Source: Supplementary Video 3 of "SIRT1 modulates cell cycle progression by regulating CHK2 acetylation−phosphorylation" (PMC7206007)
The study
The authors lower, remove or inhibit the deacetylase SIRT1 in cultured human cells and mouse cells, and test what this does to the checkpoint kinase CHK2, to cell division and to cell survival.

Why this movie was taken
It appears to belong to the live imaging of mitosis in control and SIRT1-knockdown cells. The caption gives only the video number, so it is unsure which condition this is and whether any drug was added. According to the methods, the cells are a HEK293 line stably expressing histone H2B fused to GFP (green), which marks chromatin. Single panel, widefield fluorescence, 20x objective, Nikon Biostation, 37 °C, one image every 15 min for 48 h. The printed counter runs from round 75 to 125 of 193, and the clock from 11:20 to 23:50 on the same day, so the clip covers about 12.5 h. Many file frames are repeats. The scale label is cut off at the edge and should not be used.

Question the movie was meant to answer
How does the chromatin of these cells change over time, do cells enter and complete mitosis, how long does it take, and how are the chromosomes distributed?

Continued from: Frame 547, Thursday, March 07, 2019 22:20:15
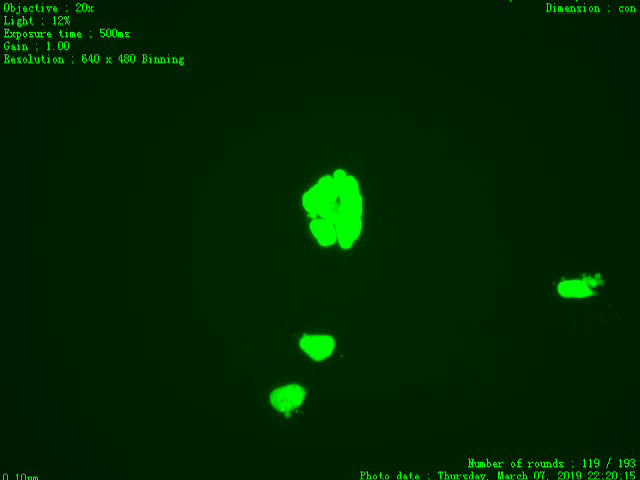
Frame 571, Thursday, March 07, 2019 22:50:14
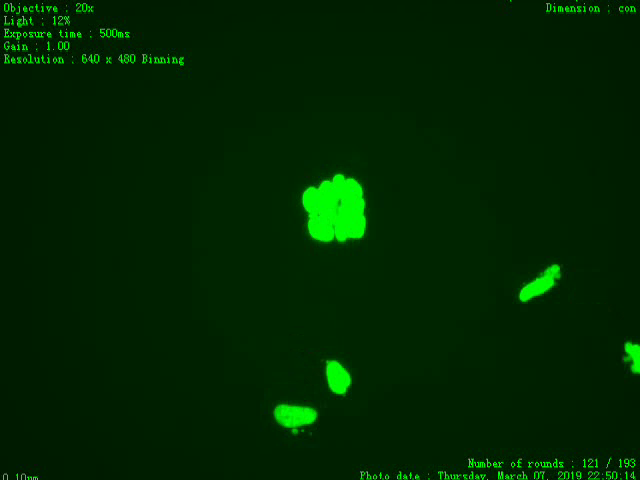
The third cell's abnormal division now probably has two surviving products, each carrying badly grouped chromatin. A knobby, multilobed mass comes into view at the field edge, probably the lost partner returning, though another cell could have entered and fragmentation of a dying cell is not excluded. The mass already in view travels about its own length away from it and narrows into a slanted rod, its cluster of small H2B-positive bodies trailing at one end. This shared movement favours micronuclei or buds in the same crawling cell. No bridge is visible between the masses.

The giant nucleus becomes shorter and squarer as its side fissure nearly closes, while rounded lobes stand out around the remaining central gap. This again fits shifting of packed nuclei or deeply constricted lobes, without segregation.

The formerly cleft daughter moves about twice as far as its sister, yet their spacing barely changes. The sister lengthens, stays mottled, and keeps a bead now distinct from its margin, consistent with a micronucleus.

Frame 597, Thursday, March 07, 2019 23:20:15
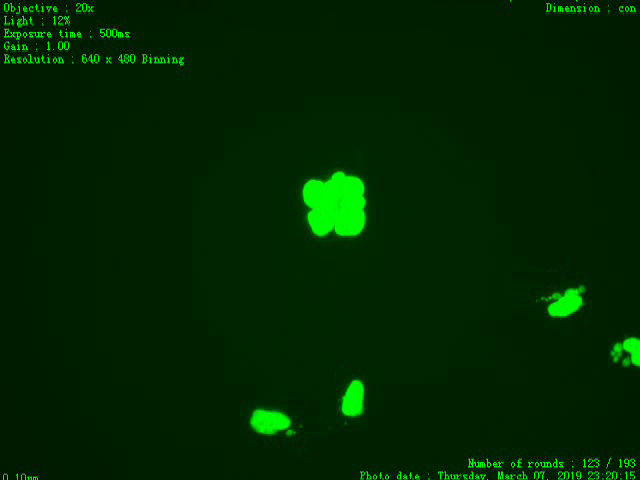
The third cell's two division products draw back toward each other, each with its own crop of small chromatin bodies. Their spacing falls by about a third, mostly as the rod-like nucleus shortens and travels toward its partner. Its H2B-positive bodies now lie along one flank, and a beaded string trails behind it, away from the partner; this may be a bridge remnant or a line of small fragments. The partner, still partly out of view, shows smooth lobes beside a cluster of separate, rounded bodies, which fits misgrouped chromosomes forming micronuclei. Two hours after scattering, the larger masses persist without collapsing into dense balls, further favouring abnormal mitotic exit, though apoptosis of the partner remains possible.

The giant nucleus almost closes its central gap while its lower cleft widens, leaving about four broad lobes. The gap was therefore probably space between packed lobes rather than a fixed hole.

The daughters crawl apart, widening their spacing by about half. The sister's bead trails at its end facing its sibling, still unresolved.

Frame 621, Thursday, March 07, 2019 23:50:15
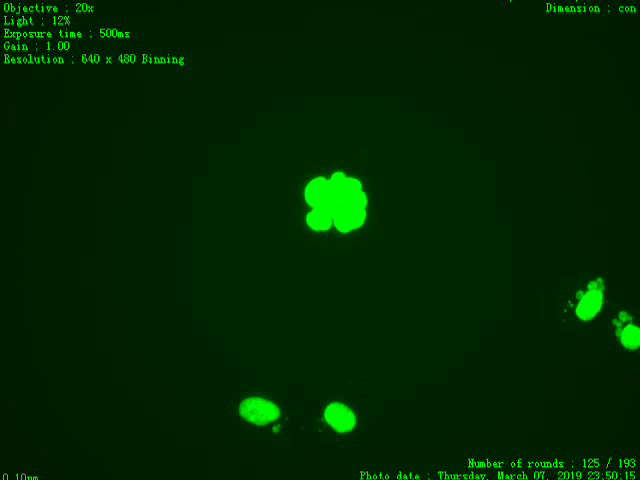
The third cell's two products are settling into interphase-like nuclei, each with a crown of micronuclei or buds, which makes death by apoptosis less likely. Two and a half hours after scattering, the rod has relaxed into a smooth oval and its partner shows one rounded main body. Their spacing falls by over a third, probably by crawling, though an unseen cytoplasmic link could also draw them together. Small bodies cluster at one end of each, and faint specks still trail the first.

Both daughters of the earlier division also become broad ovals. Together they project about two-thirds more area than at 12:50, which fits nuclear growth in interphase as well as cell flattening. The sister's bead now stands clear of its nucleus, strengthening the micronucleus reading more than 11 hours after separation. In HeLa cells with H2B-GFP, most micronuclei likewise persisted through the following cell cycle [PMC7502055].

The giant nucleus closes its central gap into a scalloped cluster, keeping one narrow cleft; in 12.5 hours it has shown no segregation. Both divisions seen here thus left chromatin outside the main nuclei, but mitotic duration and SIRT1's role cannot be judged from this clip.

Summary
H2B-GFP follows DNA, which cells normally condense, align and split equally before nuclei re-form. Two cells here divided, both imperfectly. The first had a single oval chromatin body at 11:50 and two comparable masses by 12:20. H2B-positive specks lay between them by 12:50, probably bridge remnants or lagging fragments. Its daughters crawled apart and repeatedly met without their nuclei fusing. Leftover chromatin remained near them at 23:50, when the two nuclei together projected about two-thirds more area than at 12:50, fitting interphase growth. The third cell stayed single and motile until its chromatin turned rounded and blurred at 19:50–20:50, probably mitotic rounding. By 21:20 it had two main masses with small outlying pieces; tapered tails at 21:50 indicated a chromatin bridge, reduced to a very faint, interrupted trace at 22:20 and gone from view by 22:50. By 23:50 both products had smooth main nuclei with clustered micronuclei or buds, favouring abnormal mitotic exit over apoptosis. The giant chromatin remodelled its lobes and closed its central gap but never segregated in 12.5 hours, most consistent with a multilobed or multinucleate interphase cell, probably polyploid.

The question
The movie answers this partly. Two of three starting cells probably divided, and each left two products that persisted to the end; the giant cell did not divide. Chromosome distribution is the clearest result: 12:20–12:50 shows two similar sets followed by specks between them, while 21:20–23:50 shows scattering, a bridge and micronuclei or buds. Exact chromosome equality cannot be measured because the signal saturates. Mitotic duration is only loosely bounded, because the clip shows one image every 30 minutes and no clear metaphase plate. If the third cell's blur marks mitotic rounding, it began between 19:20 and 19:50 and the masses separated between 20:50 and 21:20, giving one to two hours. Completed cytokinesis is also unproven without a membrane marker. A division in companion Video 1 showed two sets without detectable specks, but its condition is also unknown and its exposure was shorter. The unknown condition, few cells and absent matched control prevent any conclusion about SIRT1 or CHK2.

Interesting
First, the giant nucleus opened and closed clefts reversibly. Packed nuclei from failed divisions, or one deeply lobed nucleus, could explain this; persistence is certain, architecture is not. Confocal imaging with lamin and membrane markers would distinguish them, and DNA measurement would test polyploidy.

Second, the third cell's small pieces at 21:20 lay largely outside its two main masses, not only between them. They could be chromosomes left near spindle poles by failed congression or a multipolar spindle, alongside the bridge. Confidence is low to moderate, because death during mitosis could also scatter chromatin. Faster imaging with tubulin and centromere markers, plus a caspase reporter, would test this.

Third, the first daughters converged at 16:50 and 18:50 before separating widely by 19:50. A lingering cytoplasmic link could delay abscission, but ordinary crawling explains this equally well, so confidence is low. The question matters here because, in human cancer cells, ATM and CHK2 help hold Aurora B at the midbody; inhibiting either brings premature abscission and chromatin breakage when a bridge is present [PMC8699595]. Nothing in this clip reports CHK2 activity. Membrane and midbody markers, or photoactivated cytoplasmic dye in one daughter, would reveal a connection.

